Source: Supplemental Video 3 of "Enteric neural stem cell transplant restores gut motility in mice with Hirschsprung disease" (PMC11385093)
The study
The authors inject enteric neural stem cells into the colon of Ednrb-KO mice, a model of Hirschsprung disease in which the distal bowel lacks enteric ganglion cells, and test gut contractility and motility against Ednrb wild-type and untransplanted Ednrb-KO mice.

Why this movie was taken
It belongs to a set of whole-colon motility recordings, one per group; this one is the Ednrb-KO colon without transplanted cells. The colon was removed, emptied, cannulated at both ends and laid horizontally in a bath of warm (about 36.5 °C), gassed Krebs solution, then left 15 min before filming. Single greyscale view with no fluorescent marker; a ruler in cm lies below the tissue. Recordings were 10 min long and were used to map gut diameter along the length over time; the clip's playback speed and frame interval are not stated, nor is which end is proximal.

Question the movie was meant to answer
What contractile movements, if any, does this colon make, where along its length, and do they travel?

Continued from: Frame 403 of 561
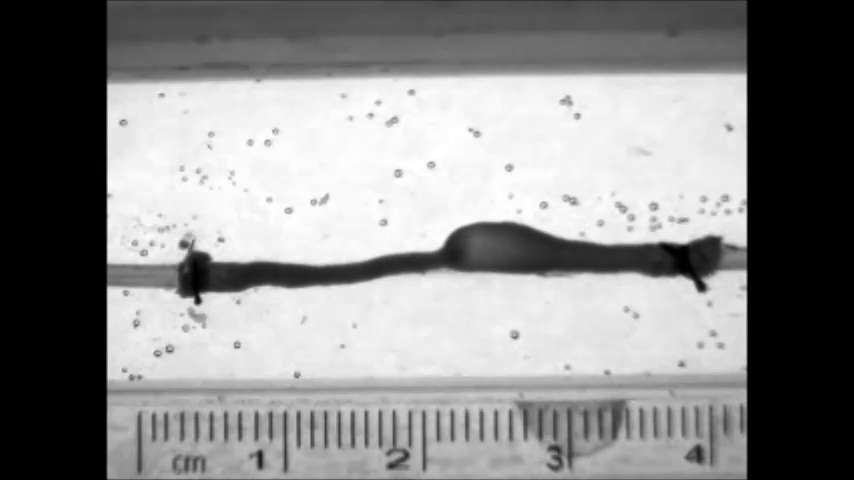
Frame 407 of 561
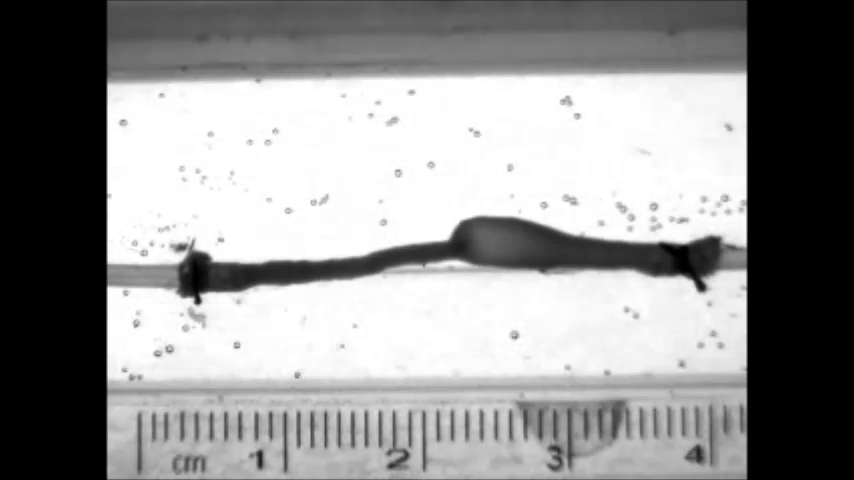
The circular muscle keeps its grip on the emptied stretch and edges forward again. The front moves from about 2.17 to 2.23 cm as the wall near 2.3 cm narrows, and the dark spot is pushed the same small distance ahead. The outer-wall tags do not shift with it, so a little more muscle is probably contracting; a change in length alone would have moved them.

The junction first sags slightly, then rises by about half a millimetre, and the emptied side straightens, much as early in the first slow creep. Small changes in lengthwise tone, or the fuller side bending against the narrow one, could produce this.

The bulge stays about 3.5 mm wide, and its shoulder steepens against the neck. The wall from 3 cm to the 4 cm tie does not visibly widen, so there is still no clear sign of fluid passing on. Near the 1 cm end, the wall just beyond 0.75 cm changes very little, giving only weak support for new tightening at the usual initiation site.

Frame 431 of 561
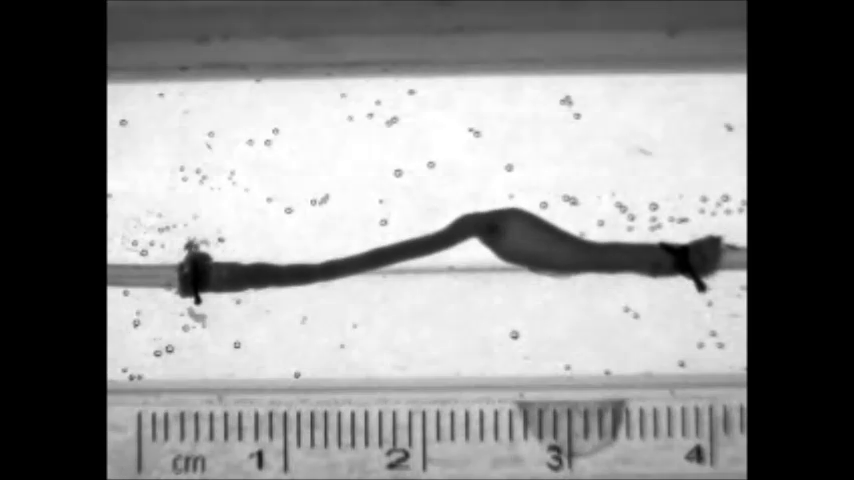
The circular muscle resumes its advance and closes more of the filled segment, repeating the end of the first wave. For the first part of the interval little moves. Then, within about ten frames, the front steps from about 2.24 to 2.43 cm as the wall near 2.3 cm narrows from 2.4 to 1.6 mm. It ends near 2.5 cm with the dark spot pushed up against the bulge. The outer-wall tag near 2.8 cm shifts by less than half a millimetre, so contraction of new muscle explains most of this, with at most a little longitudinal shortening.

The displaced fluid swells the wall near 2.8 cm to about 3.8 mm, and the wall from 3.0 to 3.2 cm opens by a few tenths of a millimetre, probably stretched by it. Some fluid therefore moves on, but no contraction follows it toward the 4 cm tie. The colon also buckles upward again where narrow and filled stretches meet, and the blunt shoulder becomes a tapered wedge.

The step near 0.75 cm smooths into a taper, giving little support to renewed tightening there. The same sequence occurring twice suggests a reproducible response to a resisting load, but does not separate myogenic from neural drive.

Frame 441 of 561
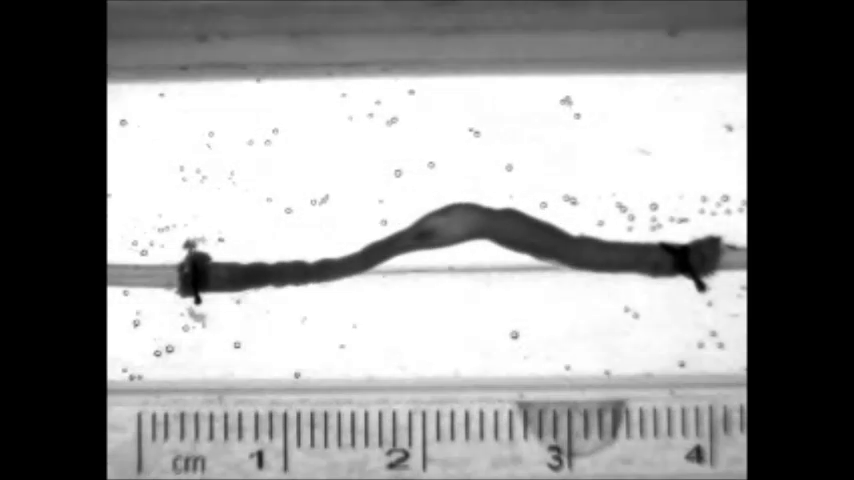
The circular muscle gives way just behind the leading edge of the second squeeze, and fluid flows back into wall it had emptied, as in the first cycle. The wall between about 2.0 and 2.4 cm pales and widens to about 2.5 mm, while the bulge slims from roughly 3.8 to 2.6 mm. Near 2.5 cm a constriction tightens briefly as the wall behind it opens, then eases. Release begins abruptly, and filling builds gradually. Muscle nearer the 1 cm end stays narrow, and the stretch toward the 4 cm tie keeps about its calibre and carries no contraction.

The dark spot smears and jumps from about 2.45 to 2.05 cm in two frames, then drifts to 2.0 cm. The outer bend and wall tag barely move during that jump, so backflow carrying residue is the better reading. The emptied wall becomes scalloped near 1.0–1.5 cm, perhaps slight lengthwise shortening as its tone changes.

Two cycles of squeeze, slow advance against a load and backflow show reproducible, travelling but poorly propulsive activity. Neither missing inhibition nor outlet resistance is excluded.

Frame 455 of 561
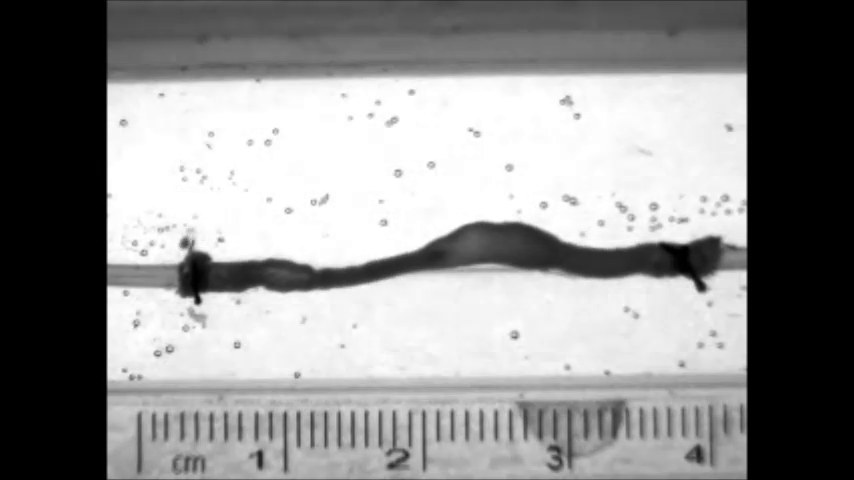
The muscle near the 1 cm end relaxes after the backflow, as it did in the first cycle, so the second squeeze also releases in patches. Between about 0.8 and 1.2 cm the wall pales with lengthwise streaks, then widens from about 1.7 to a little over 2 mm, becoming a rounded pocket. Muscle from about 1.3 to 1.9 cm stays narrow. A small step on the pocket's near side could be renewed tightening at the usual initiation site, or just bending.

The middle now departs from the first cycle: backflow partly reverses. The wall near 2.5–2.8 cm pales and refills gradually to about 3 mm, its dent softens, and the wall near 2.0–2.2 cm slims. Muscle on the far side may have relaxed, or residual squeeze may have returned fluid there.

The arch wavers, then drops about 1 mm at the end, probably from longitudinal shortening. The dark spot moves only to about 2.1 cm, and no contraction travels toward the 4 cm tie.

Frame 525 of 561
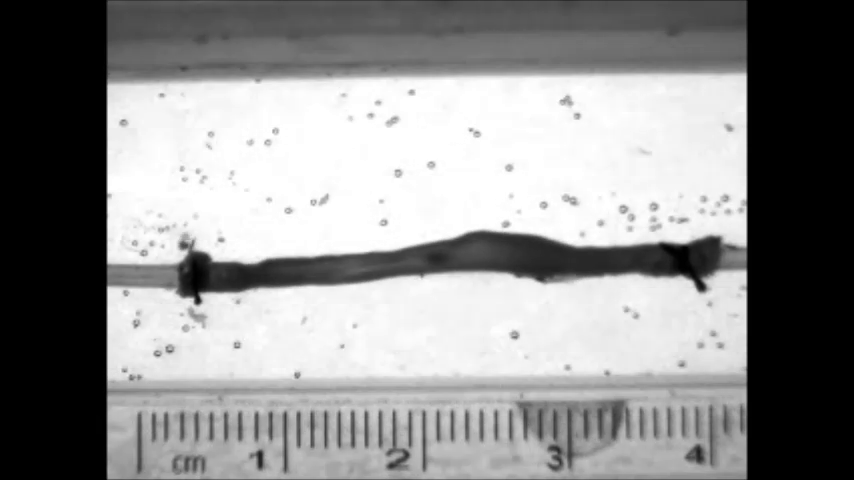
The circular muscle near the 1 cm end sends out a train of small travelling contractions while the last of the second squeeze lets go. Shallow rings form near 0.8 cm, narrow the pocket by about 0.3–0.4 mm, and move to about 1.2 cm before fading. At least three cross 1.0 cm, roughly 23 frames apart; one briefly splits the pocket in two. They run in the same direction as the large waves but cover only about 4 mm. Faster flickering near 0.8 cm rides on top of them. Such a regular rhythm suggests ICC pacing from the usual initiation site, though surviving neurons remain possible.

Release of the old squeeze spreads from the same end: the pocket's far edge advances from about 1.2 to 1.6 cm, then the remaining neck opens late, widening from about 1.3 to nearly 2 mm. Muscle may be relaxing in sequence, or the small contractions may be pressing pocket fluid into wall whose tone is fading.

The arch rises slightly, then sinks below its starting height while its crest stays near 3 mm wide, probably from longitudinal shortening. The dark spot remains near 2.1 cm. A step near 0.75 cm remains at the end, but no deep third wave has set off, and nothing travels toward the 4 cm tie.

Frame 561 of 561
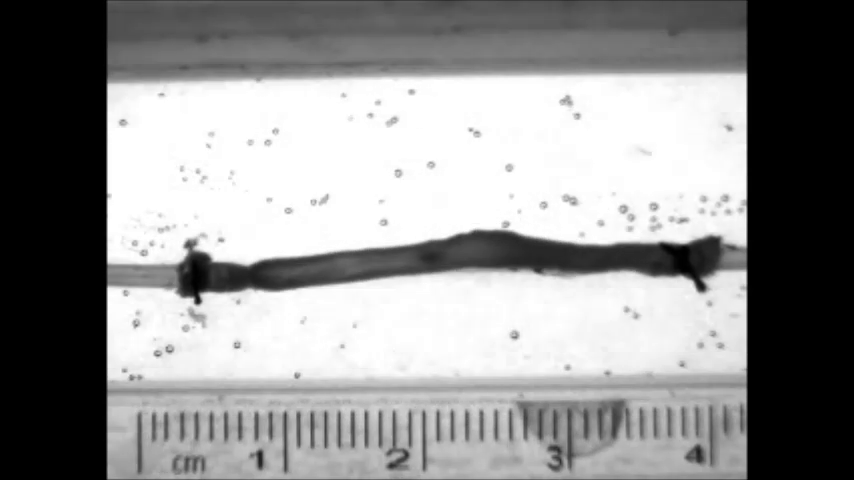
The circular muscle tightens again at the usual initiation site, but the recording ends before showing whether a third large contraction will travel. A pinch near 0.8 cm persists early, relaxes to about 2.2 mm midway, then returns at the end as a clear neck about 1.6 mm wide. The wall just beyond it becomes fuller and paler, while the crest slims a little toward 2.8 cm, so some fluid has probably drifted back.

The arch rises and sinks repeatedly by about 1 mm or less, consistent with fluctuating longitudinal tone. The dark spot stays near 2.1 cm.

Across the clip, this colon is active: two large contractions started near the 1 cm end, ran quickly to about 2.0 cm, crept on to about 2.5 cm against distended wall, then released with backflow. Smaller, faster contractions played over the first few millimetres in between. None visibly travelled from 3 cm to the 4 cm tie. If oblique folds mark the 1 cm end as proximal, that fits an aganglionic distal segment failing to relay or relax. Outlet resistance and unmarked nerves leave the cause, and ICC versus neural drive, unresolved.

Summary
Circular muscle squeezes this isolated colon from outside the lumen, longitudinal muscle bends and slightly alters its length, and trapped fluid loads both. Pacemaker ICC or surviving neurons could trigger the activity. No clock is shown, so times are frame numbers.

A step near 0.8 cm is already present at frame 1. The first contraction creeps from there to 1.1 cm by frame 87, then runs to 2.0 cm by about 121, swelling the wall ahead to 3.5 mm. It slows but keeps closing new wall, reaching about 2.55 cm by 163, while tags on the outer wall hardly move. Between 162 and 170 the wall behind its leading edge reopens and fluid flows back. The rest releases in patches until 263, with shallow rings rippling toward the 1 cm tie every 5–8 frames.

A second contraction leaves the same site near 285, reaches 2.0 cm by about 377 and 2.5 cm by 431, and releases with backflow by 441. Between 455 and 525, small contractions run from 0.8 to about 1.2 cm every 23 frames or so. A new neck forms near 0.8 cm by 561. Bowing continues throughout, and the stretch from 3 cm to the 4 cm tie carries no visible wave.

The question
The movie answers this largely. The colon does contract: two large circular contractions start near 0.8 cm, travel about 1.7 cm in the same direction and end near 2.5 cm (frames 45–163 and 285–433). They are fast to 2.0 cm and slow beyond it (137, 157, 407, 431). Smaller contractions stay within 0.8–1.3 cm (around 180–220 and 455–525). Beyond 3 cm the wall only stretches when fluid is pressed in, by up to 0.8 mm at 3.0 cm, and then recoils; 165 and 441 show the backflow. Activity therefore propagates over part of the length, with little lasting forward transport. The wall near 0.8–1.3 cm shows oblique folds, a feature of proximal mouse colon [PMC10272736], so travel is probably toward the anus. The movie cannot say how fast it is in real time, whether nerves drive it, or whether missing ganglia cause the stop.

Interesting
1. One site produces three rhythms: large waves about 240–270 frames apart, small travelling contractions about every 23 frames, and ripples every 5–8 frames. In rat colon, ripples follow large contractions in the proximal part, and some proximal rhythmic contractions survive nerve block [PMC3618275], so ICC may set the fast rhythms while neurons or distension set the slow one. I am confident of the ripples and small waves; two large waves cannot establish a rhythm, and the nearby tie may irritate muscle. Timed recordings with tetrodotoxin, plus ICC calcium imaging, would test it.

2. Both waves slow at 2.0 cm and end near 2.5 cm. The shared places are clear; the cause is uncertain. It could be an innervation border or the load of trapped fluid. Staining the filmed tissue for neurons and ICC, and varying outlet pressure, would separate them.

3. Release starts just behind the leading edge, while muscle nearer the 1 cm end stays contracted, and the dark spot shoots back about 4 mm in one or two frames while the outer wall barely moves. The spot is probably luminal residue, which makes backflow likely. Stretched muscle may yield or be actively relaxed. Luminal beads, pressure recording and a nitric oxide synthase blocker would test this.

